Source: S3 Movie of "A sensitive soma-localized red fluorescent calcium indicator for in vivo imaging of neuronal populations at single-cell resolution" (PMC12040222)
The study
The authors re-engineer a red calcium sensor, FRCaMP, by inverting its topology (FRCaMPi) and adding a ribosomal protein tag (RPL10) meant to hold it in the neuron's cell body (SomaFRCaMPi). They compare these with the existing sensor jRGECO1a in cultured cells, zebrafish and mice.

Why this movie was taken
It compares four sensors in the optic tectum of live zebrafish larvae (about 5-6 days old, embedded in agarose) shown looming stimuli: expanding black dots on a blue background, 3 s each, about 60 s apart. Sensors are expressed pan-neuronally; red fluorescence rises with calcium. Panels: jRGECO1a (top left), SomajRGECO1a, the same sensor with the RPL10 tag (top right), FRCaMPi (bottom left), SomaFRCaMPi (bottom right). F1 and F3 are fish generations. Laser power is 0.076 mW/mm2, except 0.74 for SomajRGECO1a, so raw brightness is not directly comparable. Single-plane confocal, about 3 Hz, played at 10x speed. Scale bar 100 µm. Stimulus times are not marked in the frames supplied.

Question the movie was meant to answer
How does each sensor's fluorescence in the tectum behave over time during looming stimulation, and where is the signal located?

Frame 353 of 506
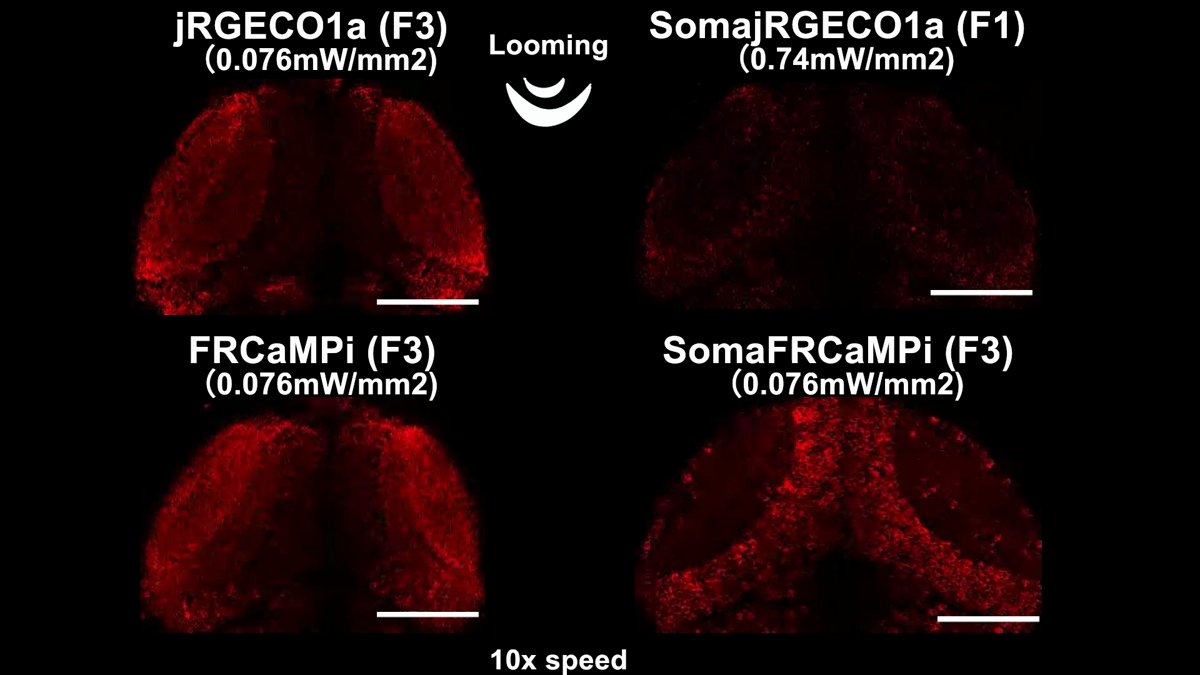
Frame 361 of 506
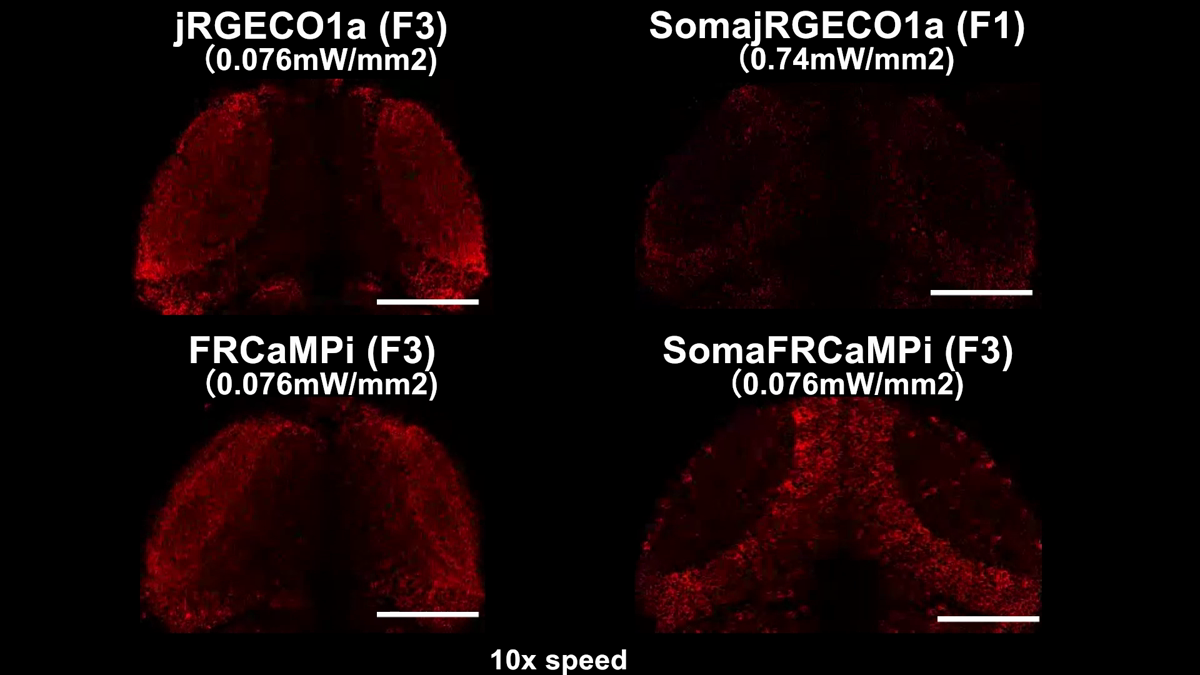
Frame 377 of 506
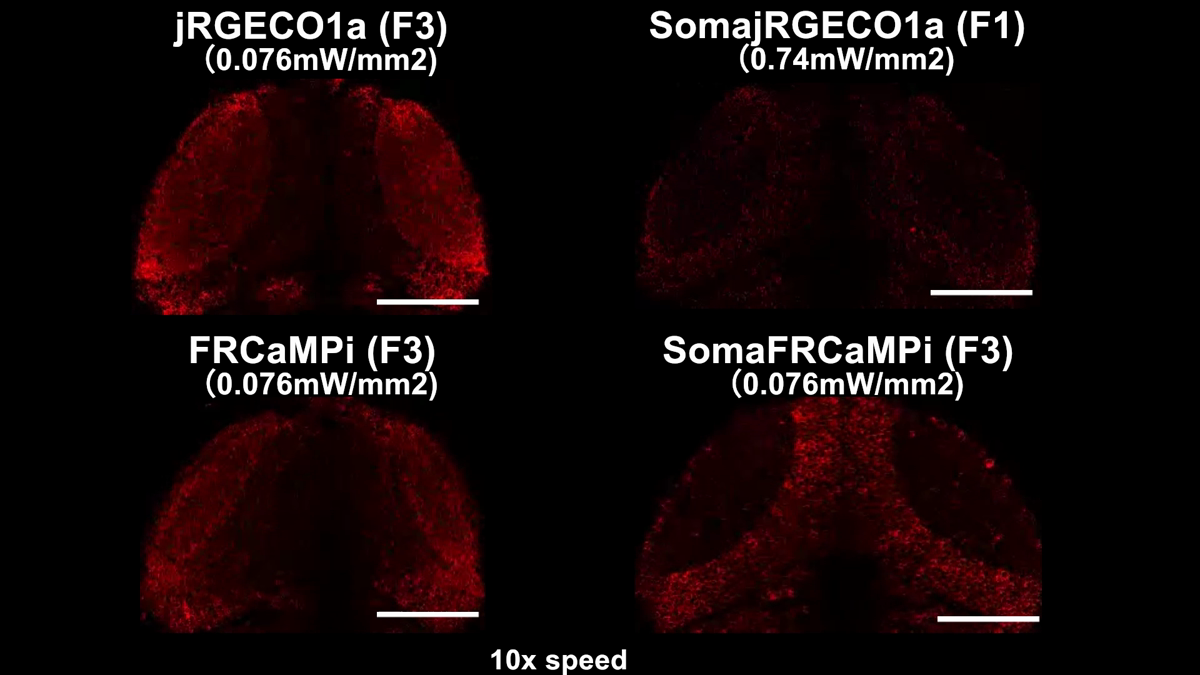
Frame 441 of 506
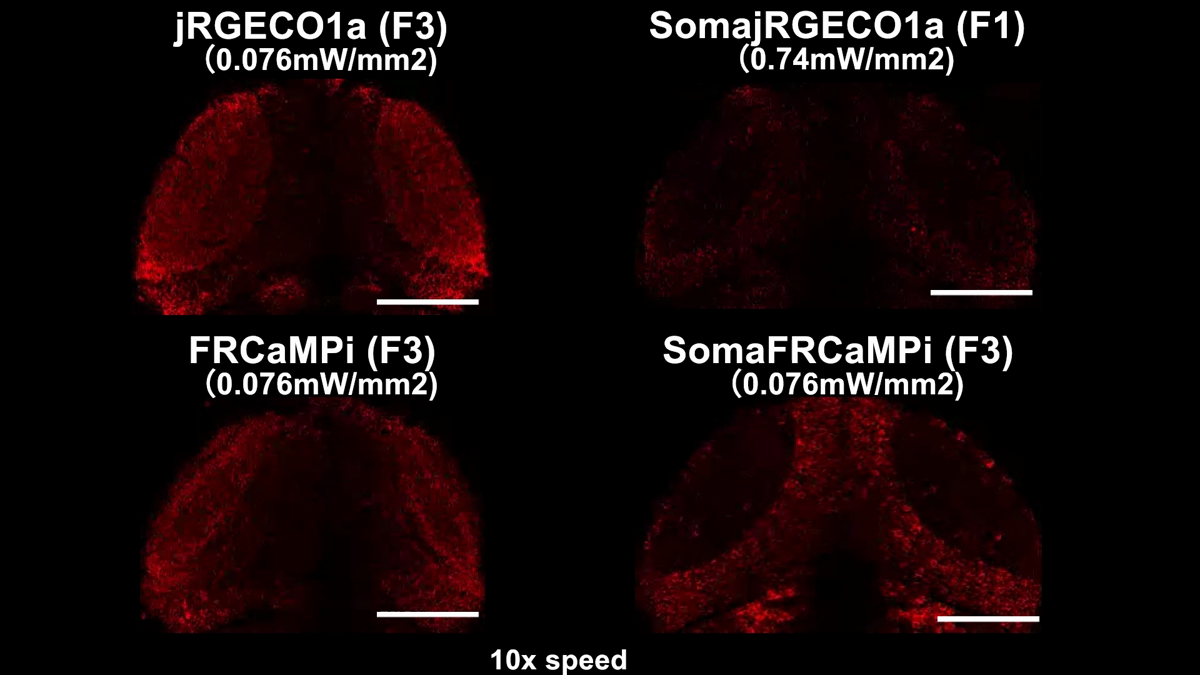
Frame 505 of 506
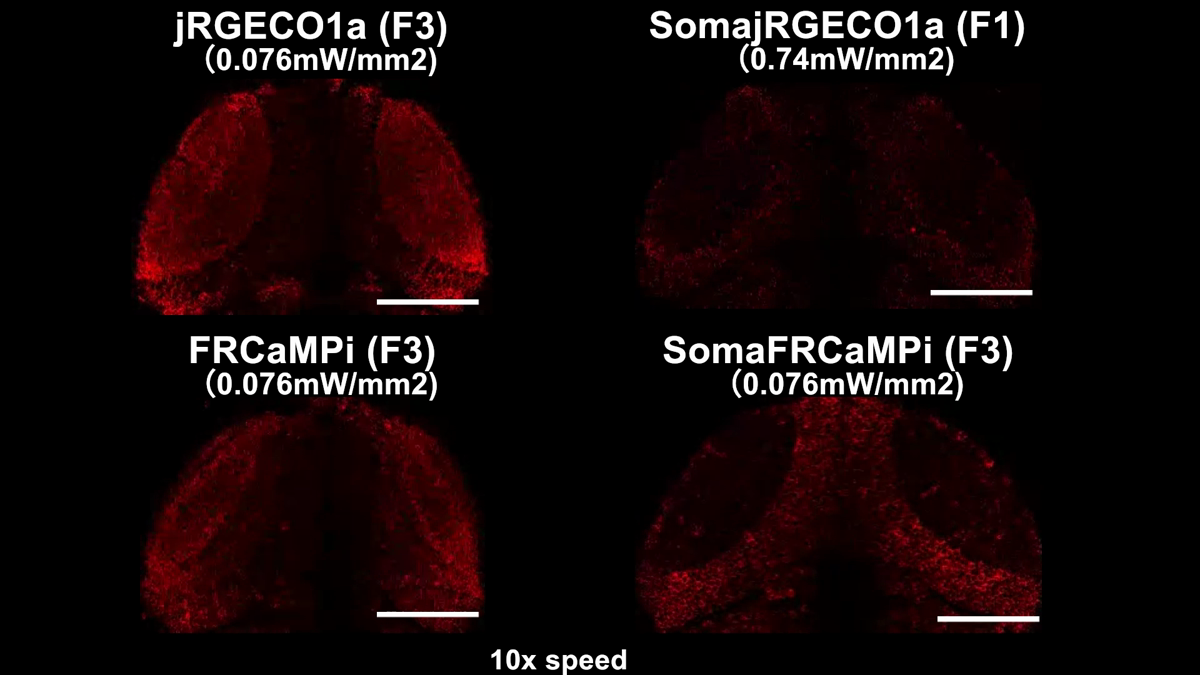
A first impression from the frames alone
Paired cell clusters behind the tectum fire together once, without a loom, and recover very slowly. Seen: both clusters more than double within about 2 s with no looming marker, stay bright for several seconds and return over more than 10 s. The same cells were dimly visible before and fade in place, and neither loom drives them comparably. Established: zebrafish cerebellar Purkinje cells are active with tail and eye movements [PMC6374073]. Inference: these are probably cerebellar neurons active in a motor attempt or internal state change. Nearby tectal cells do not show a matching rise, so the event seems separate from visual processing. The movie contains only one such event.

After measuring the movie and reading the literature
Paired hindbrain cell groups flare together, unprompted
In one zebrafish larva, two matching groups of nerve cells just behind the visual brain brightened together about threefold, some 30 seconds after the last visual stimulus began, and then faded at about the speed expected of the sensor.

What cannot be tested comes first. There is no tail or eye record, no cell marker and no second event of this size, so cause and cell identity remain open.

The event itself is real. In the SomaFRCaMPi fish, one of four panels, two patches behind the posterior arms of the tectal cell layer brightened between frames 429 and 433. Masks drawn from the event rose 3.3-3.6 times; plain boxes rose 2.7-3.1 times. Of 19 cell-like spots, 18 rose by more than half their baseline and 15 more than doubled. Left and right half-rise times differ by less than a frame. The last loom had begun about 30 s earlier. No spot at the first loom and one at the second reached half its event size, though a few spots do respond to looms. Neighbouring posterior tectum stayed flat.

Artefact is unlikely. The tectum neither moved nor blurred and kept its texture through the event (r 0.95-0.97). Texture inside the patches changed and then returned (r 0.90), so largely dim cells were recruited.

Three parts of the first description need narrowing. Recovery is not unusually slow: the final decay has a half-time near 4 s, like that plotted for this sensor and no slower than tectal loom responses in the same fish. The first decay is slower, which suggests activity continued. A second pulse at frames 448-452 is clear in the averages, but only 7 of 19 spots show it by my criterion. And 'once' is true only of a large event. The two sides are coupled throughout: outside looms and the event their fast fluctuations correlate at 0.69, above every circular shift tried (maximum 0.36), while correlation with tectum is 0.15 or less. Five small shared rises came earlier, two of them during loom periods.

A tectal rise accompanies the second pulse, but such rises are frequent (10 left, 14 right), so the match may be chance.

A dark cleft places the patches outside the tectum. The authors' shock experiment recorded apparently the same or an adjacent region, which they call superior medulla oblongata. By position I favour the cerebellar plate, at about 65%. A movement attempt or state change is possible but untested, and an unmarked disturbance cannot be excluded.

The paper's text and its zebrafish figures (Fig 4, S7, S8) do not report this event. Broad motor-related cerebellar activity without stimuli is already known (PMC6374073). What is left as new is one unexplained two-sided flare in one fish, of modest interest.

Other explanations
1. Tilt or focus change (about 3%). For: cluster texture changes at peak. Against: tectal position, sharpness and texture unchanged; original texture returns; sensor-like decay.
2. Display, codec or splice artefact (under 1%). Against: labels and other panels flat at onset.
3. Tectal cells (about 7%). Against: dark cleft, 18 of 19 spots poorly loom-driven, low correlation with tectum.
4. Delayed response to loom 2 (about 5%). Against: 30 s delay, 0 of 1 similar events after loom 1. For: the pair shows small rises near both looms.
5. Unmarked stimulus such as vibration (about 15%). Cannot be excluded; none is described in the Methods read.
6. Local seizure-like discharge (about 5%). Against: single and confined; no convulsant described.
7. Anterior hindbrain turning region (about 5%). Against: its sides are highly antiphasic in PMC4841782; here they are in phase.
8. Abnormally slow calcium recovery (about 3%). Against: final decay matches the sensor in the paper and the tectum of this fish. For: first decay is slower, tau 25 frames.

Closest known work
NEAREST OPENED: PMC6374073 (passages). Purkinje activity tied to tail and eye motion is broad across most of the larval cerebellum, and simple spikes were analysed in blank trials too. Same: probable region, broad activity without a stimulus. Differs: behaviour recorded, Purkinje cells identified. Left as new: one unexplained, large, two-sided flare with no behaviour or identity, so little.
PMC4841782 (opened, passages): spontaneous whole-brain activity tied to fictive swimming, with weakly tuned or untuned cerebellar signals; its main clusters are antiphasic.
PMC6134141 (opened, passages): HuC:GCaMP5G hindbrain during swimming; paired clusters there are stimulus-locked and some cerebellar cells are suppressed.
PMC5701187 (opened, passages): granule neurons, heterogeneous responses during optokinetic behaviour.
PMC11255392 (opened, passages): granule cells tonic and graded over seconds, stimulus-driven.
PMC9519051 (opened, passages): granule cells needed for threat-induced immobility; a lead only.
PMC12889612: search abstract only, not opened.
Exact event not found, but searches reach titles and abstracts only.

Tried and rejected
Focus/tilt, drift, repeated frames, codec and label changes: rejected. Second-pulse dip as a panel-wide artefact: rejected because posterior tectum, labels and other panels do not share it. Coupling of the second pulse to the tectum, which I stressed in the first draft: withdrawn, since tectal neuropil rises are frequent. L-R correlation as shared panel noise: rejected by control regions and circular shifts, though the two neuropil sides also correlate at 0.63. Event-drawn masks checked against plain boxes: effect smaller but kept. Unusual slow recovery: rejected. Local image shift inside the clusters: not interpretable, R gives 4.85 px while adjacent tectum gives 0.05, because texture changes. A check ran out of memory and was rerun as a check.

